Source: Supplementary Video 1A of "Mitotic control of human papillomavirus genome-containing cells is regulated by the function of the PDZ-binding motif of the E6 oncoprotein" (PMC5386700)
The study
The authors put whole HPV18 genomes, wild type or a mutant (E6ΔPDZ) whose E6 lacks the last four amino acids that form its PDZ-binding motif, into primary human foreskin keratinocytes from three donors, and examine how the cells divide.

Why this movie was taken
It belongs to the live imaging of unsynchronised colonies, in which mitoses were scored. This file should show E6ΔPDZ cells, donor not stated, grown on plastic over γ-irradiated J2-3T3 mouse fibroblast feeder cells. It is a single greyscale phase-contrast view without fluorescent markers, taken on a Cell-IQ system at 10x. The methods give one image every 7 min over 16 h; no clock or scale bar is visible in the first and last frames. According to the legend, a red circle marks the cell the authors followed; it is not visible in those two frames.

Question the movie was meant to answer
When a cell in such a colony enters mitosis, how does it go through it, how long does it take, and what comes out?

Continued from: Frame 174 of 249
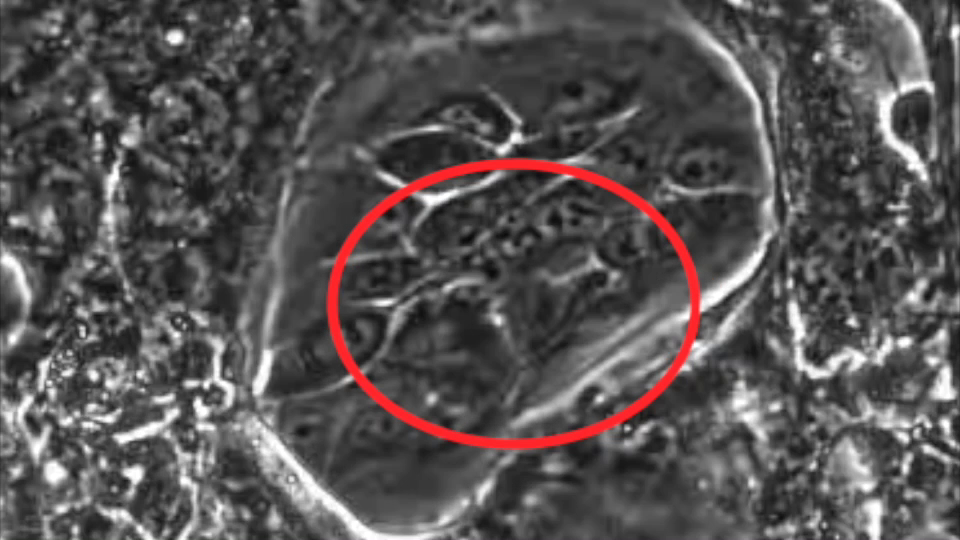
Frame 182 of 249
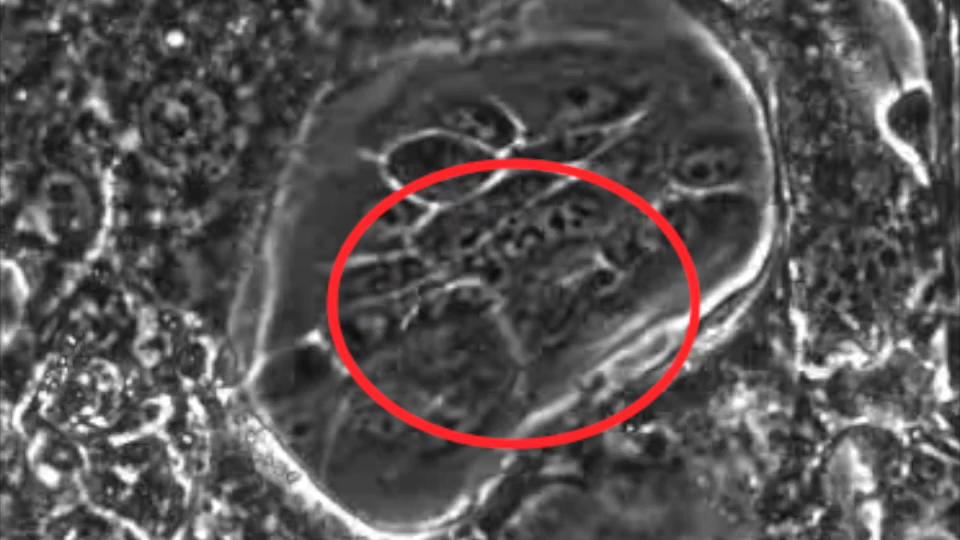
The second dividing cell, the neighbour toward the notched flank, has now cleaved. Where two chromatin sets lay apart, two dark bodies sit on either side of a bright cleft, the outer one compact and smooth against the colony rim. Neither shows nucleoli yet, as expected just after chromatin segregation, and the bright cleft marks the furrow between daughters that are still rounded.

The border through the circled cell has persisted and become straighter and more continuous, running from the upper cleft toward the lower-flank folds. This strengthens the case for cleavage into two daughters, although a bridge would be hard to see. Both areas lie flat, without a convincing nucleus.

The dark cell beside the lens-shaped cell has shortened into an oval with a blunt, rounded end and a bright cleft around it. It shows no nucleolus. It is probably rounding for mitosis, though I cannot see a plate, and simple retraction is possible.

If each refresh is 7 min, the second cell went from a nucleus with nucleoli to separated chromosomes within about 21 min, and to cleavage within about 28 min.

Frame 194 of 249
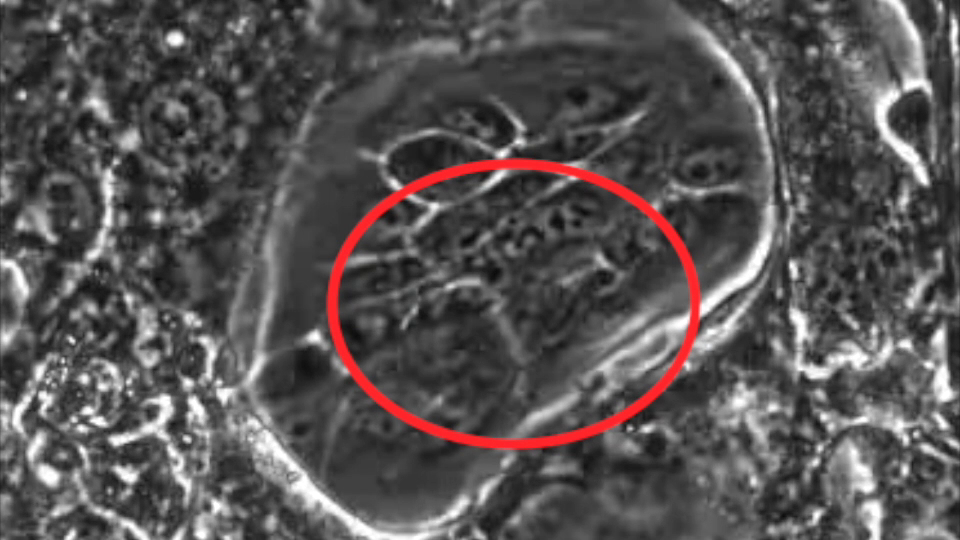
None of the dividing cells changes visibly over this interval. The border between the circled cell's probable daughters, the bright cleft between the second pair, with its dark outer body at the colony rim, and the dark, blunt-ended oval cell beside the lens-shaped cell all stay exactly as they were. Even the feeders' fine granules keep their places, so one recorded image is being held, for longer than the usual eight or nine frames. An exposure is probably missing, and this is not evidence that the daughters have paused or settled.

The borders' persistence here therefore adds no support for completed abscission, and the lack of nucleoli in the daughters cannot be read as delayed nuclear re-formation. Whether each daughter rebuilds a single nucleus, and whether the oval cell goes on to divide, both have to wait for the next real exposure.

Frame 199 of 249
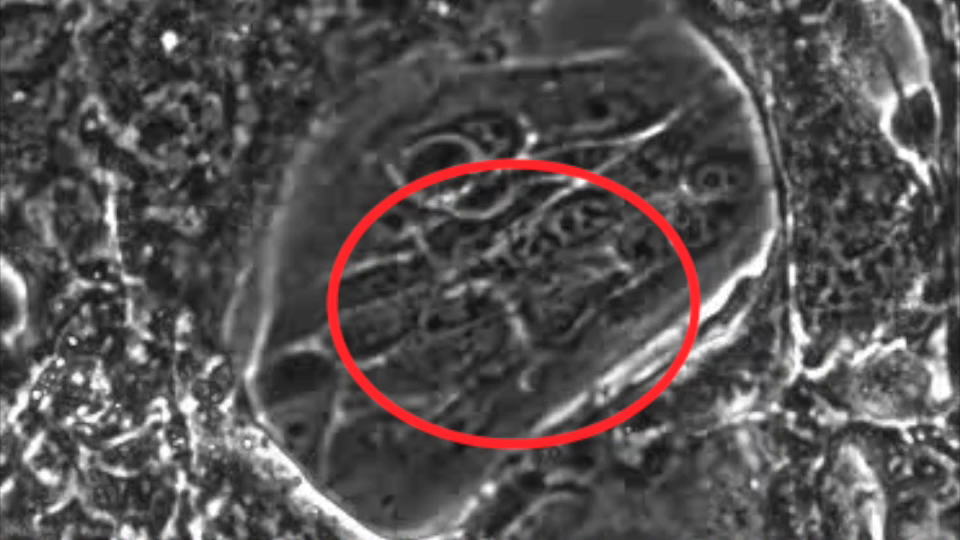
A third keratinocyte has divided. The dark oval cell beside the lens-shaped cell is replaced by two rounded dark bodies, each capped by a bright arc on its outer side, with a row of bright spots between them. This is the look of a cell pinched by a cleavage furrow. Its chromosome separation fell in the unseen time before this image, so its segregation cannot be judged.

In the second pair, the daughter at the rim stays dark and compact, while the inner one has flattened and lengthened, with a faint outline that is probably a re-forming nucleus.

The circled cell's probable daughters are the flattest. The upper part of their border is thicker and more curved, while the lower part breaks into a short hook that no longer clearly reaches the lower-flank folds. They may be remodelling a young junction or overlapping; partial furrow regression, which would leave one binucleate cell, cannot be excluded. Small dark spots beside the border could be nucleoli, but no nuclear outline encloses them.

The lower-flank folds tighten into a sharper edge, consistent with changing lamellar tension. These changes span about two refresh intervals, or roughly 14 min at the stated rate.

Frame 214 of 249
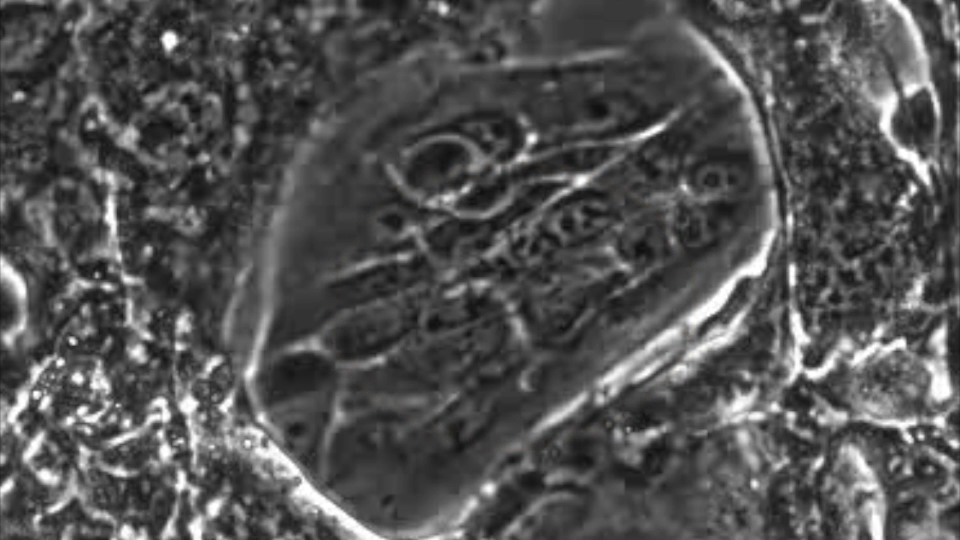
The three dividing cells do not visibly change. The circled pair's curved border, detached hook and dark spots keep their form, as do the feeders' fine granules, so one recorded image is held, again for longer than usual, while the authors' circle fades away. The circle's removal may mean they considered the event complete, but it is not evidence of abscission; two daughters, a pair still joined by a bridge, or one binucleate cell after partial furrow regression all remain possible there.

Losing the circle exposes the other two divisions more fully. Beside the lens-shaped cell, the third cell's two rounded bodies are now both visible, each with a bright outer arc, and the bright spots between them mark a furrow rather than a simple cleft around one cell. Toward the notched flank, the elongated, outlined profile is the inner daughter of the second pair, next to its dark, compact sister at the rim. Its outline is probably a nucleus re-forming, but neither sister shows clear nucleoli yet.

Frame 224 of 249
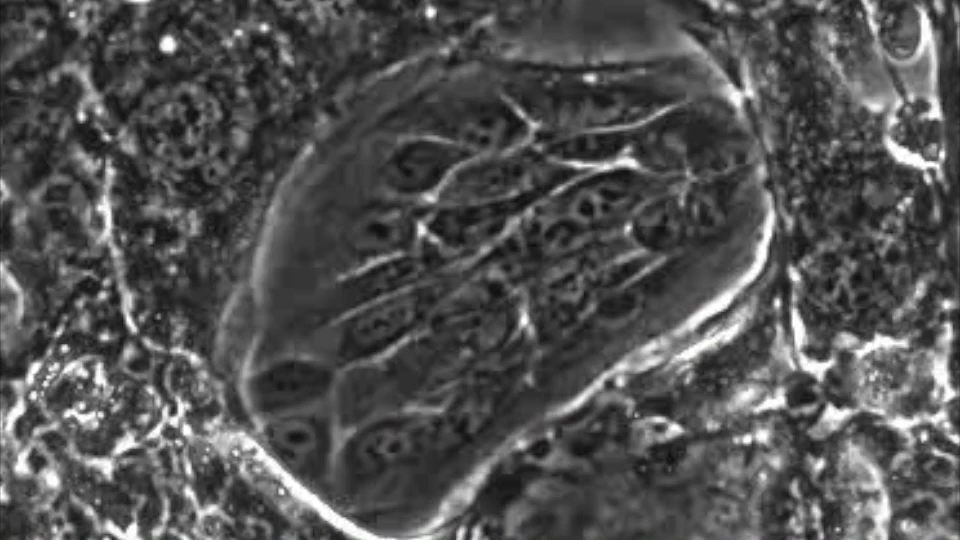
The daughters of all three divisions settle back toward interphase. In the first step, the third cell's two rounded bodies flatten and a continuous bright border runs between them. In the second, each contains a nucleus, a round one with dark internal detail on the notched side and an oval one with small dark spots across the border, so this division has given two cells with one visible nucleus each.

In the second pair, the elongated inner daughter now shows a nucleus with several dark nucleoli, and its sister at the rim, still dark and compact, shows small dark spots. Both have probably rebuilt nuclei, though the rim daughter spreads more slowly.

The circled pair's detached hook gives way to a longer, nearly continuous bright border, which weakens the idea of furrow regression. It still does not clearly reach the lower-flank margin, so a bridge could remain. Nucleolus-like spots show on its far side, and a rounded profile without convincing nucleoli lies beside it, so its nuclei remain the least certain.

Nuclei sharpen across the colony in the second step, partly through focus. Beside the lower corner, granular feeder material compacts, perhaps as feeders contract or degenerate.

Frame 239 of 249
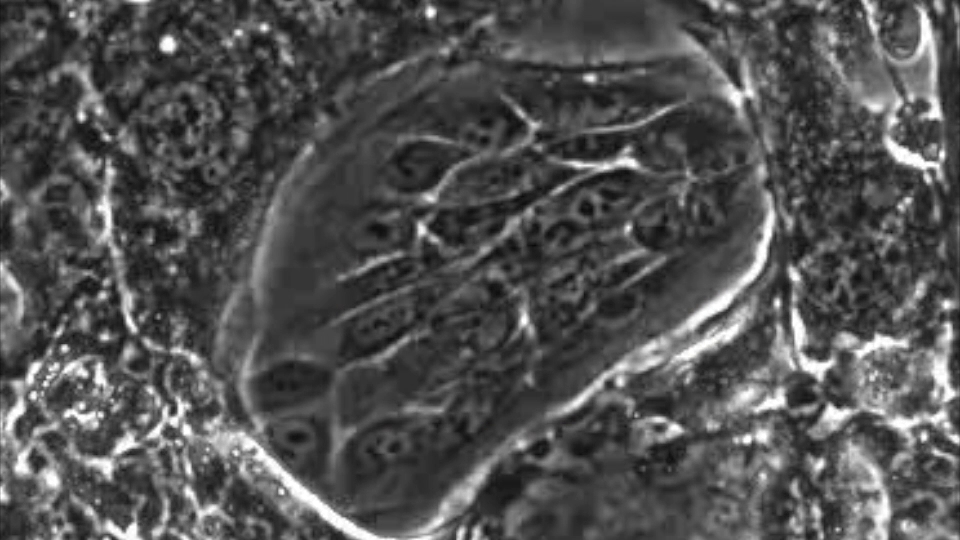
The daughters of the three divisions and their neighbours do not visibly change. The circled pair's border, the nuclei on either side of the third pair's border, and the nucleolus-bearing inner daughter with its dark sister at the rim all keep their form, and even the feeders' granules hold still, so one recorded image is being held for longer than usual. This is neither evidence that the daughters have settled nor extra support for completed abscission.

The evidence on what came out of these mitoses therefore stays where it was. The circled cell gave a plate, two separated chromatin masses, then a border that has changed shape but not disappeared; division into two cells is the likeliest reading, but no resolved nucleus can be assigned to either daughter. The second and third cells each gave two bodies in which nuclear detail has returned, so two separate daughters are better supported there, though chromosome numbers cannot be read. No further keratinocyte shows rounding, a plate or a furrow.

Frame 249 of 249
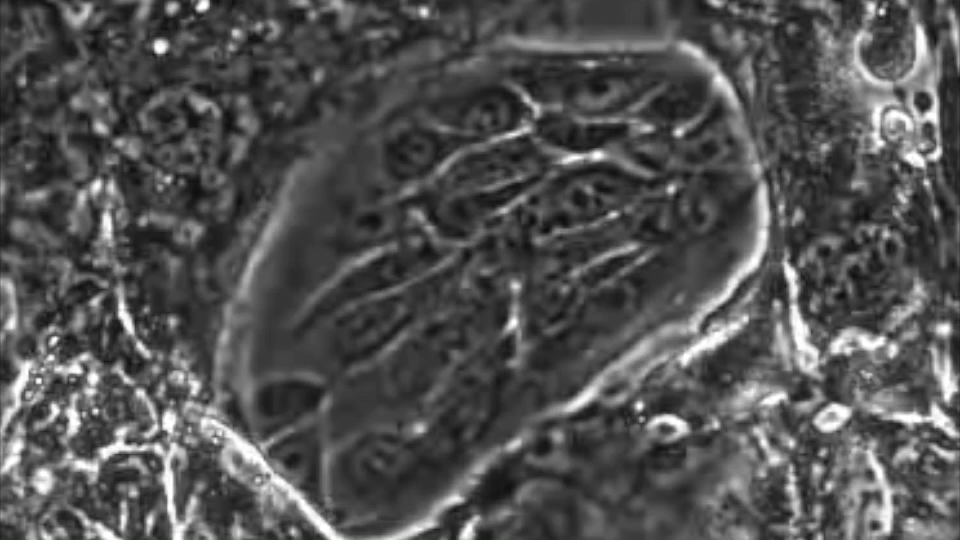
The movie ends with the daughters of all three divisions still separated. The circled pair's border persists through two steps, one at the start of this interval and one at its end, although it becomes shorter and kinked. That supports cleavage over furrow regression, but neither daughter shows a resolved nucleus of its own, so abscission and equal segregation remain unproven. The third pair is clearest: a bright border divides a cell with a round nucleus from one with an oval, spotted nucleus. In the second pair, the inner daughter keeps its elongated nucleus, while its sister at the rim remains darker and more compact than its neighbours, so it has respread least.

Elsewhere the sheet keeps adjusting its tension. In the first step, a faint curved border between two marginal cells straightens from an internal junction to the free rim, probably pulled taut by junctional actomyosin; it then fades as nearby clefts rearrange. A nucleus with a dark nucleolus lies beside it, so this is not another cleavage. The upper margin moves outward and brightens, consistent with lamellar advance or a thicker edge. Outside the colony, a feeder forms rounded, vacuole-like bodies, possibly as it degenerates. No further keratinocyte enters mitosis.

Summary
Human keratinocytes carrying mutant HPV18 genomes form a cohesive island among growth-arrested feeder cells. In other work, HPV18 E7 drives such cells into cycle while E6 weakens p53 checkpoints. Up to frame 138 the cells stay flat and remodel their contacts, while a concave flank deepens until about frame 82 and then spreads outward. Three keratinocytes then divide close together. The cell in the authors' circle shows a chromosome plate from about frame 140, two separated chromatin masses at 165 and a new border by 174. Its neighbour toward the notched flank loses its nucleoli by 165, is in anaphase at 174 and has cleaved by 182. A third cell, beside the lens-shaped cell near the top, darkens and retracts (174, 182) and is two rounded bodies by 199. All three pairs stay separated to the end, and nuclear detail returns in the second and third by 224. A new image normally appears about every 8.3 frames; five refreshes are missing, so some stages are unseen.

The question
The cells retract only partly, segregate their chromosomes in the plane of the sheet where this can be seen, cleave and respread. If each regular refresh is one 7-min exposure, the circled cell's plate lasted at least 7 and less than 35 min, and about 28 min separate the first plate from the new border. The second cell went from visible nucleoli to anaphase within about 21 min and to cleavage within about 28 min. These are bounds, since mitotic entry was not timed and the movie has no clock. What comes out is most simply two daughters each time. That is best supported in the second and third pairs, where nuclei reappear; the circled pair's nuclei stay unresolved, so a bridge or unequal segregation is not excluded there, though the authors' legend classes its division as normal. A few cells in one colony cannot show what losing the PDZ-binding motif does.

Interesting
Three divisions fall within about an hour by the same estimate. Sister or cousin cells with correlated cycles could explain this, or it may be chance. I am confident of the divisions and unsure of the cause. Lineage tracking from single founder cells with a cell-cycle reporter would test it.

The circled cell's chromatin masses look different (165), a pair of bars against a larger U. In the companion wild-type movie labelled normal, each anaphase set also appears as paired dark lines, so the bars are probably one edge-on set and the U a tilted one. Missegregation is possible but not shown. H2B imaging in three dimensions would decide.

The mitotic cells round only partly (151, 174). The wild-type cell in the normal-division movie is also lens-shaped at metaphase, whereas a mutant cell in the abnormal-division movie becomes a full circle, so partial rounding alone is not a sign of failure. Neighbours or retained adhesions may restrain it; in other epithelia, mitotic cells round by actomyosin contraction and pressure against confinement (PMC4696517). Z-stacks and cutting neighbouring junctions would test it.

